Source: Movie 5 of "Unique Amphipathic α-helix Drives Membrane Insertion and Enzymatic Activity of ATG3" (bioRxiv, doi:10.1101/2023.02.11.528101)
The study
The authors examine the amphipathic helix at the N-terminus of ATG3, the E2-like enzyme that attaches LC3 to membrane lipid during autophagy. They alter or replace this helix and test how ATG3 then works and behaves in cells.

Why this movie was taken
It is one of a set comparing normal ATG3, ATG3 lacking the helix, and helix mutants in live cells. Here, ATG3 knockout mouse embryonic fibroblasts express the 5W mutant, in which five small hydrophobic residues of the helix (valines and alanines) are changed to bulky tryptophan. Cells are in starvation medium. ATG3(5W) carries an internal GFP; Halo-ATG5, labelled with SaraFluor 650T, marks autophagic membranes. Three stacked panels show one small cropped region: red (top), green (middle), merge (bottom). The panels are unlabelled; red is presumably Halo-ATG5 and green ATG3(5W)-GFP. DeltaVision wide-field microscope, deconvolved; one image every 30 s, 41 frames. No clock or scale bar is visible.

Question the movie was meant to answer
Where is the mutant ATG3 over time, and how does its distribution relate to that of ATG5?

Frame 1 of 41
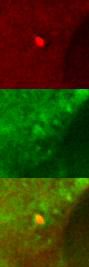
Starvation has these fibroblasts building autophagosomes, and one ATG5-positive structure, probably a growing phagophore, is already present. From other work, ATG5 is joined to ATG12 and works with ATG16L1 as an E3-like complex. It gathers on the phagophore, recruits ATG3 carrying activated LC3 through ATG12, and promotes LC3 transfer to phosphatidylethanolamine; most of it leaves around closure. ATG3's N-terminal amphipathic helix inserts shallowly into loosely packed, curved membrane, and its weak hydrophobicity probably lets the enzyme bind briefly and let go. Five tryptophans should make the helix grip lipid more strongly, so the test is whether ATG3(5W) still follows ATG5 or settles on other membranes. With no endogenous ATG3, the mutant is the only ATG3 in the cell.

Halo-ATG5 is concentrated in a single compact spot above a diffuse cytosolic pool. ATG3(5W) is spread through the cytoplasm with several faint puncta and patches, most of them without ATG5, which could be other membranes or aggregates. A modest ATG3(5W) patch lies at the ATG5 spot, so some mutant may be there, but it is no brighter than patches elsewhere, and the merged overlap partly reflects cytosolic background. Both proteins are sparse in the adjoining dark area, possibly the nucleus or space beyond the cell edge.

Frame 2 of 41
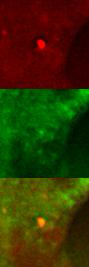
The ATG5-positive structure persists through this half minute, about as bright and compact as before and only slightly displaced. That fits a phagophore still holding its conjugation machinery, with no sign yet of the ATG5 release expected near closure. A small ATG3(5W) punctum now lies at or just beside the ATG5 spot, where a broader patch lay before. Some mutant may therefore be moving with this membrane, which slightly strengthens the case for co-residence, but the punctum is weak and two time points cannot exclude chance overlap.

Most ATG3(5W) remains diffuse or in ATG5-free patches, especially beside the dark region. These patches have changed shape and position, so they are probably on mobile membranes or drifting through focus rather than being fixed aggregates. A very faint second ATG5 speck appears away from the main spot; it could be a new assembly site, but it needs to persist to count.

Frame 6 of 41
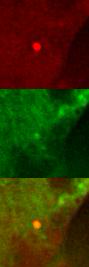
ATG3(5W) now looks like a genuine resident of the ATG5-positive membrane. Over these two minutes its small punctum stays on the ATG5 spot in every frame, at about one and a half times the surrounding cytoplasm, an excess that only one or two in a hundred random places in the cytoplasm reach. The two also make the same short displacements, but part of that motion is a shift of the whole field, so the steady local excess is the better argument. It supports both proteins being on one structure, probably a phagophore, so the tryptophans have not abolished recruitment. It does not show that LC3 transfer is working. The ATG5 spot remains compact, with no clear loss of signal, so machinery release has not begun.

Recruitment is nevertheless modest: the ATG3(5W) punctum is dimmer than the ATG5-free patches beside the dark region, which persist throughout and change shape into a more beaded band. That persistence makes simple focus drift less likely and fits mutant held on another membrane, though clustered protein remains possible. A second ATG3(5W) punctum nearby lacks ATG5 and fades by the end. The faint ATG5 speck noted earlier disappears after the next frame, so it gives no evidence of a sustained new assembly site.

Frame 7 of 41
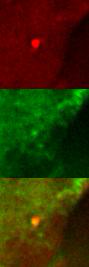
ATG3(5W) stays with the ATG5-positive structure, which shows no sign of releasing its conjugation machinery. The ATG5 spot is still bright and compact, and the weak ATG3(5W) punctum moves with it in the same direction, remaining on or just beside it. This step says little about a shared membrane, because the ATG5-free patches and the dark-region boundary shift the same way and by a similar amount, probably from bulk movement of the cell or the field. The punctum's persistence at the spot remains the better argument.

The ATG5-free ATG3(5W) beside the boundary persists but rearranges. Its inner bead dims and merges into a curved band, while the outer part lengthens along the edge. A flexible or crowded membrane compartment, perhaps held by the tryptophan helix, fits this better than a rigid aggregate, but its identity is unknown.

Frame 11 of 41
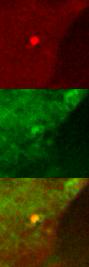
The phagophore candidate keeps its conjugation machinery and now carries ATG3(5W) more convincingly. ATG5 stretches from a round spot into a short bar for about a minute and a half, then becomes compact again without obvious loss of signal. This could be a cup-shaped membrane turning or briefly extending, or two adjoining patches that are not resolved. ATG3(5W) takes up a similar elongated shape, brightest midway, then looser and dimmer, then concentrated again at the ATG5 spot with a faint extension toward the dark region. A matching change of shape supports a shared membrane better than joint drift did. The fluctuating brightness could reflect exchange or focus, so steady accumulation is not shown.

The ATG5-free ATG3(5W) band loses its inner arm, while the remainder gathers into a rounded patch with a dimmer centre. That suggests mutant on a remodelling membrane, perhaps around a vesicle, though its identity remains unknown.

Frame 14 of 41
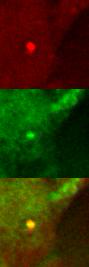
The phagophore candidate now concentrates ATG3(5W) more strongly while keeping its ATG5. Over a minute and a half the loose ATG3(5W) patch tightens into a compact punctum that brightens in the last two frames, reaching about two and a half times the surrounding cytoplasm. This is the clearest enrichment so far, probably from recruitment by the E3-like complex with the tryptophan helix slowing release. How far the mutant outpaces ATG5 is uncertain: the ATG5 peak is at the display ceiling, and its summed signal also rises, though less. Better focus could therefore explain part of the gain, and three frames cannot separate lasting accumulation from the earlier fluctuation. By the end ATG5 trails slightly beyond the ATG3(5W) punctum, so the two may not fill quite the same part of the membrane.

The ATG5-free ATG3(5W) patch extends inward again from its rounded form, first as a second lobe, then as a beaded chain and a lumpy band. Such rapid regrowth favours mobile, perhaps tubular or clustered membranes over a solid aggregate. A tiny ATG5 speck appears near this band but fades, so sustained recruitment there is not shown.

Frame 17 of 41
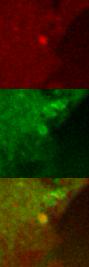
The phagophore candidate appears to make a sudden jump toward the dark-region boundary, with ATG5 and ATG3(5W) found together again on the far side of it. The spot barely moves in the first half minute, then shifts by more than its own width in the next, while the boundary stays put and the ATG5-free band does not follow. Bulk drift cannot explain that, so a shared membrane is the best reading, although a spot that dims and reappears could also be another structure coming into focus.

At the jump ATG5 falls to about a third of its signal and ATG3(5W) barely rises above cytoplasm, so the shared move shows mainly in the next frame, when both return in one rounded structure. Movement or loss of focus explains that better than release and re-recruitment. Afterwards both are weaker than before, so the ATG3(5W) enrichment I described has not built steadily. ATG3(5W) now forms a tiny ring with a dimmer centre, while ATG5 remains compact. The mutant may outline a cup or vesicle, but defocus could mimic this, and one frame cannot show closure.

The ATG5-free band breaks into beads and regathers into lobes. A faint ATG5 speck at its outer edge fades by the end, so sustained recruitment there remains unproven.

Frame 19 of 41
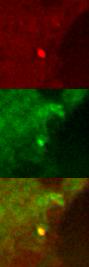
The phagophore candidate regains strong ATG5 and ATG3(5W) signals together while travelling away from the ATG5-free band. The two move as one, with a larger second step that exceeds the band's slight shift in the same direction, so bulk drift explains only part of it. The mutant therefore stays with this membrane during transport. Because both proteins brighten in parallel as they tighten into one small, slightly elongated spot, better focus or membrane reorientation is likelier than a burst of recruitment, and ATG5 has not been released.

The ATG3(5W) ring becomes lopsided, then a compact punctum, so the ring I described was probably defocus or a passing orientation rather than a step toward closure.

The band's lobes first merge, then spread into an arch along the dark region, consistent with ATG3(5W) on a flexible membrane. A faint ATG5 haze near its outer arm recalls the earlier speck, but is too weak to establish recruitment.

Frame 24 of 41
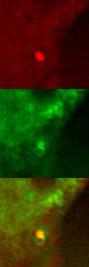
The phagophore candidate now appears to have ATG3(5W)-marked membrane extending beyond its ATG5-rich patch. ATG5 stays a bright, sharp oval throughout, so the machinery is still held, while ATG3(5W) keeps a bright core there and adds faint loops. These lie on both sides of the core at first, then mostly toward the band, and finally form a small ring on the side away from it. ATG5 does not outline the ring. Midway, a thin ATG3(5W) line also curves from below the core deeper into the cell and is gone half a minute later; it could be a tubule or sheet edge that the helix binds, though it follows the border of an ATG3-poor zone. The mutant may be spreading along a cup or onto an adjoining membrane, perhaps because its tryptophans hold lipid without the E3-like complex. Deconvolution halos could contribute, but the loops' changing, lopsided form argues for some real membrane. My dismissal of the earlier ring as defocus was therefore too firm, although neither closure nor growth is shown.

The ATG5-free band keeps remodelling, sprouting a brief upright branch, condensing into a bar and becoming beaded again. ATG3(5W) patches appear on its inner side, also without clear ATG5, so much of the mutant remains away from the ATG5 site.

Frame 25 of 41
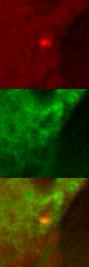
The phagophore candidate jumps toward the ATG5-free band within this half minute, keeping its ATG5 but losing much of its ATG3(5W). The band and the dark-region boundary hardly move, so this is probably transport or a sudden swing of the structure rather than bulk drift. ATG5 broadens sideways and its peak dims, yet its summed signal hardly changes, so nothing suggests that the machinery is released.

ATG3(5W) loses its bright core and small ring and falls from more than two and a half times to about one and a half times the surrounding cytoplasm, so the overlap shifts toward ATG5. The mutant may have partly detached, which would mean its tryptophans do not lock it in place. Motion or defocus could hide some of it, as at the earlier jump, but then ATG5 dimmed too, and this time it has not, which makes a real loss or redistribution more likely. One frame cannot settle it.

The band opens into an arch whose outer arm reaches down beside the spot. Its nearness now makes contact or exchange possible, but a gap remains and ATG5 does not label the arch.

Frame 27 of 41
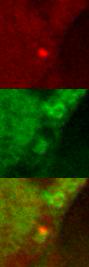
The phagophore candidate moves back away from the ATG5-free band, and its ATG3(5W) is now spread around a ring instead of concentrated on ATG5. Most of the move comes in the first half minute. ATG3(5W) then forms a small ring, with ATG5 a compact, bright spot on its band-facing rim; in the next half minute both barely move and the ring fills into a softer patch. Over spot and ring together there is about as much mutant as before the jump, but only about half of the earlier excess lies on the ATG5 spot. Wholesale detachment is therefore unlikely, and a shift from the E3-rich core onto adjoining membrane, or a turn that exposes the ring, fits better. This is the clearest separation so far: the machinery holds one sector while the mutant marks more of the structure. The ring could be a cup or vesicle membrane on which the tryptophan helix lingers beyond the E3-like complex, or an attached neighbour. ATG5 has not been released, so nothing suggests closure.

The band withdraws its outer arm, splits in two, then rejoins as a lobe and a bright loop without clear ATG5. The gap between band and spot widens, so the possible contact was not sustained.

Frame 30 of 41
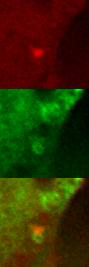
The phagophore candidate now shows ATG3(5W) as a ring in three consecutive frames, with ATG5 confined mainly to its band-facing side. The ring is clear at first, thickens and brightens, then becomes smaller and dimmer while keeping a dark centre. This persistence makes a passing defocus artefact less likely than I first thought, and the softer patch in my last note was only a brief interruption. Probably the tryptophan helix holds the mutant around a rounded cup or vesicle, while the E3-like complex occupies one sector; an attached neighbouring vesicle would look similar.

ATG5 starts as a bright oval, then broadens and dims into an irregular wedge. This could be the start of machinery release, but earlier dips recovered and ATG5 remains distinct, so closure is not shown. The ring's shrinkage could equally be a change of orientation or focus.

The band changes from loop to oblique bar to loose hook, still without clear ATG5 and separate from the ring.

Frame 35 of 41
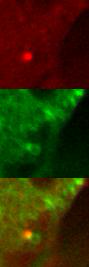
The phagophore candidate keeps its ATG5 while its ATG5-rich patch shifts around the ATG3(5W) ring. The patch starts on the band-facing side, moves progressively toward the side nearer the cell interior, and in the last half minute steps sideways to sit next to the ring. The structure may be rolling, or the patch may be sliding along or away from it. The ring stays recognisable and similar in size throughout, so persistent ATG3(5W) membrane is well supported but growth is not. ATG5 brightens, dims and broadens for two frames, then becomes bright and compact again, so the dimming I suggested might begin release was another reversible fluctuation.

ATG3(5W) finally resolves into a brighter punctum overlapping ATG5 and a dimmer ring beside it. That strengthens the alternative of an ATG5-positive site attached to a neighbouring vesicle, although a tilted cup remains possible. The mutant could reach the first through the E3-like complex and the second through its sticky helix.

The band condenses into a short streak, still without clear ATG5.

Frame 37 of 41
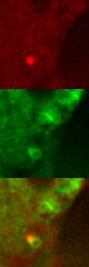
The ATG3(5W) punctum and ring on the phagophore candidate come back together, as though they are parts of one membrane. Within half a minute the dim ring beside the ATG5 site becomes a clear outline joined to the brighter ATG3(5W) patch. Half a minute later it is a small, dark-centred ring with one thick side, and ATG5 sits on and just outside that side. Most of the downward shift is shared with the ATG5-free band, so it is probably drift, but ATG5 also draws closer to the ring. That weakens the separate-neighbour reading I favoured last time; a tilted cup or a tightly tethered vesicle fits as well. ATG5 looks slightly smaller but stays bright, so neither machinery release nor closure is shown. The mutant remains richest near the E3-like complex and reaches beyond it, probably through its sticky helix.

The band's streak loosens into a patch with a faint halo, then re-forms within it, still without clear ATG5.

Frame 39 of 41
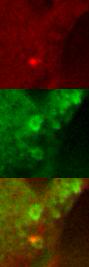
ATG3(5W) now outlines a rounded membrane that lacks ATG5, which suggests the mutant can hold a vesicle without the E3-like complex beside it. The lumpy inner patch of the band changes little in the first half minute. In the next it gives way to a bright, dark-centred ring farther into the cell, with a small punctum left near the boundary. The patch probably rounded up or swung to another orientation as it moved, though a different vesicle could have come into focus. It could be an endosome, lysosome or closed autophagosome; nothing here identifies it. Its resemblance to the ring at the ATG5 site makes that ring weaker evidence for a phagophore cup, so a tethered vesicle is again as plausible.

At the phagophore candidate, ATG5 stays bright but flattens along the ring's edge, while the ATG3(5W) ring becomes fainter and more even. At the ATG5 spot the mutant dims only a little and stays at about twice the surrounding cytoplasm, so the two still overlap, and neither loss of the mutant nor machinery release is shown.

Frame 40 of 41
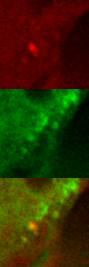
The phagophore candidate jumps toward the ATG5-free membrane in this half minute, carrying both ATG5 and some ATG3(5W). A small ATG3(5W) punctum near the boundary barely moves, so this is transport or a swing of the structure rather than bulk drift. ATG5 stays bright and becomes an oblique bar, so the machinery is still held.

ATG3(5W) changes from a faint ring to a soft patch on the ATG5 site, with no ring visible beside it. The ring membrane may have turned, left focus or separated. A faint speck with both signals appears near the old position; it could be a detached piece or a new site, but one frame cannot tell.

The ATG5-free ring opens into a lumpy hook nearer the boundary, so my vesicle reading was too firm: a bent tubule or cluster of small membranes fits as well. Its lower end now almost reaches the ATG5 site, making contact possible, but ATG5 does not spread along it.

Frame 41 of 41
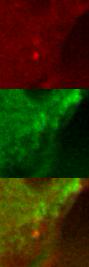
The phagophore candidate swings back away from the ATG5-free membrane, so the near-contact in my last note did not last. ATG5 travels much farther than that membrane and ends as a smaller spot with about half the signal it held through most of the movie, its lowest apart from the brief dip at the first jump. Machinery release may be starting, or the structure may be leaving focus; that earlier dip recovered, and the movie stops too soon to tell. ATG3(5W) is also at its weakest there, and no ring is visible, while ATG3(5W) elsewhere is softer too. A faint ATG5 haze now lies between the spot and the ATG5-free membrane, close to where the bright spot sat half a minute ago. The site may have split, or the haze may be the old site fading and the spot the two-signal speck I mentioned, moved and brightened; one frame cannot decide.

The hook loosens into separate lumps, again favouring flexible or clustered membrane, and it keeps its ATG3(5W) as the ATG5 site weakens. Over twenty minutes the mutant repeatedly joins the ATG5 site but never stays restricted to it, probably because the tryptophan helix also holds other membranes. Neither closure nor LC3 transfer was shown.

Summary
In starved cells, the ATG5-containing E3-like complex normally recruits ATG3 to the phagophore for LC3 lipidation. ATG3's helix probably binds lipid briefly; five tryptophans should strengthen that grip. One ATG5-positive structure, probably a phagophore, can be followed for all 20 minutes, if the spots on either side of its sudden jumps are the same. ATG3(5W) is modestly enriched there at first, about one and a half times the surrounding cytoplasm, and matches ATG5's change of shape by 5 min. It is strongest in two spells, about 6–7 min and 9–11.5 min. The spot jumps between 7 and 7.5 min without the cell boundary, and both proteins are together again by 8 min, supporting a shared membrane. ATG3(5W) loops beyond ATG5 appear from about 9.5 min. At the jump at 12 min the bright mutant core on ATG5 drops and regains only part of its strength; from 12.5 to 19 min much of the local mutant lies on a small ring with ATG5 at its edge. In the last frame the ring is gone and ATG5 is down to about half its usual signal. Meanwhile ATG3(5W) on ATG5-free membranes near the dark region keeps remodelling. Closure and LC3 transfer were not shown.

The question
Largely answered for this structure. Assuming the presumed channel identities, ATG3(5W) occupies three places: diffuse cytoplasm, the ATG5 site, and ATG5-free patches or membranes that are often brighter than the site. Frames 11, 14, 19 and 22 best show it sharing the ATG5 structure; frames 26, 28, 31 and 37 show it reaching beyond ATG5 as a ring; frames 16 and 41 show how weak the overlap can become. In the companion movies, normal ATG3 and ATG3 lacking the helix look smooth and are hardly raised at ATG5 puncta (about 1.0 to 1.1 times the surroundings), the 3W mutant is raised about 1.5 times and 5W about 1.9 times. Those small crops therefore fit the tryptophans making ATG3 linger visibly, both at ATG5 sites and elsewhere, although one structure in one 5W crop cannot say how common this is. Because ATG5 weakens only in the last frame, this crop does not show whether the mutant stays after ATG5 has gone.

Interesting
First, the ATG5 site lasts about 20 minutes, or 12 minutes counting only its longest unbroken stretch, whereas in the companion crops the longest unbroken ATG5 tracks last 7 to 9 minutes. Poor LC3 transfer or delayed closure could stall it. I have low confidence, since its start and end are unseen and the crop may favour long-lived sites. Compare lifetimes across many cells and ATG3 versions, with LC3 lipidation and closure assays.

Second, around 12 min ATG3(5W) shifts from a core on ATG5 to a ring with ATG5 in one sector, with little change in the total there. This could be a cup on which the helix spreads beyond the E3-like complex, a turn of the structure, or a tethered vesicle. I am fairly confident in the ring, which recurs for over six minutes, but not in its identity. Correlative electron microscopy and LC3, WIPI2 or ATG9 labels would help.

Third, the ATG5-free patches remodel within half a minute, suggesting flexible, perhaps reticular membrane rather than rigid aggregates. I am moderately confident, since normal ATG3 shows no such patches in its crops. The tryptophans may cause mistargeting; test with ER, Golgi, endosome and lysosome markers, photobleaching, and normal ATG3 at matched expression.

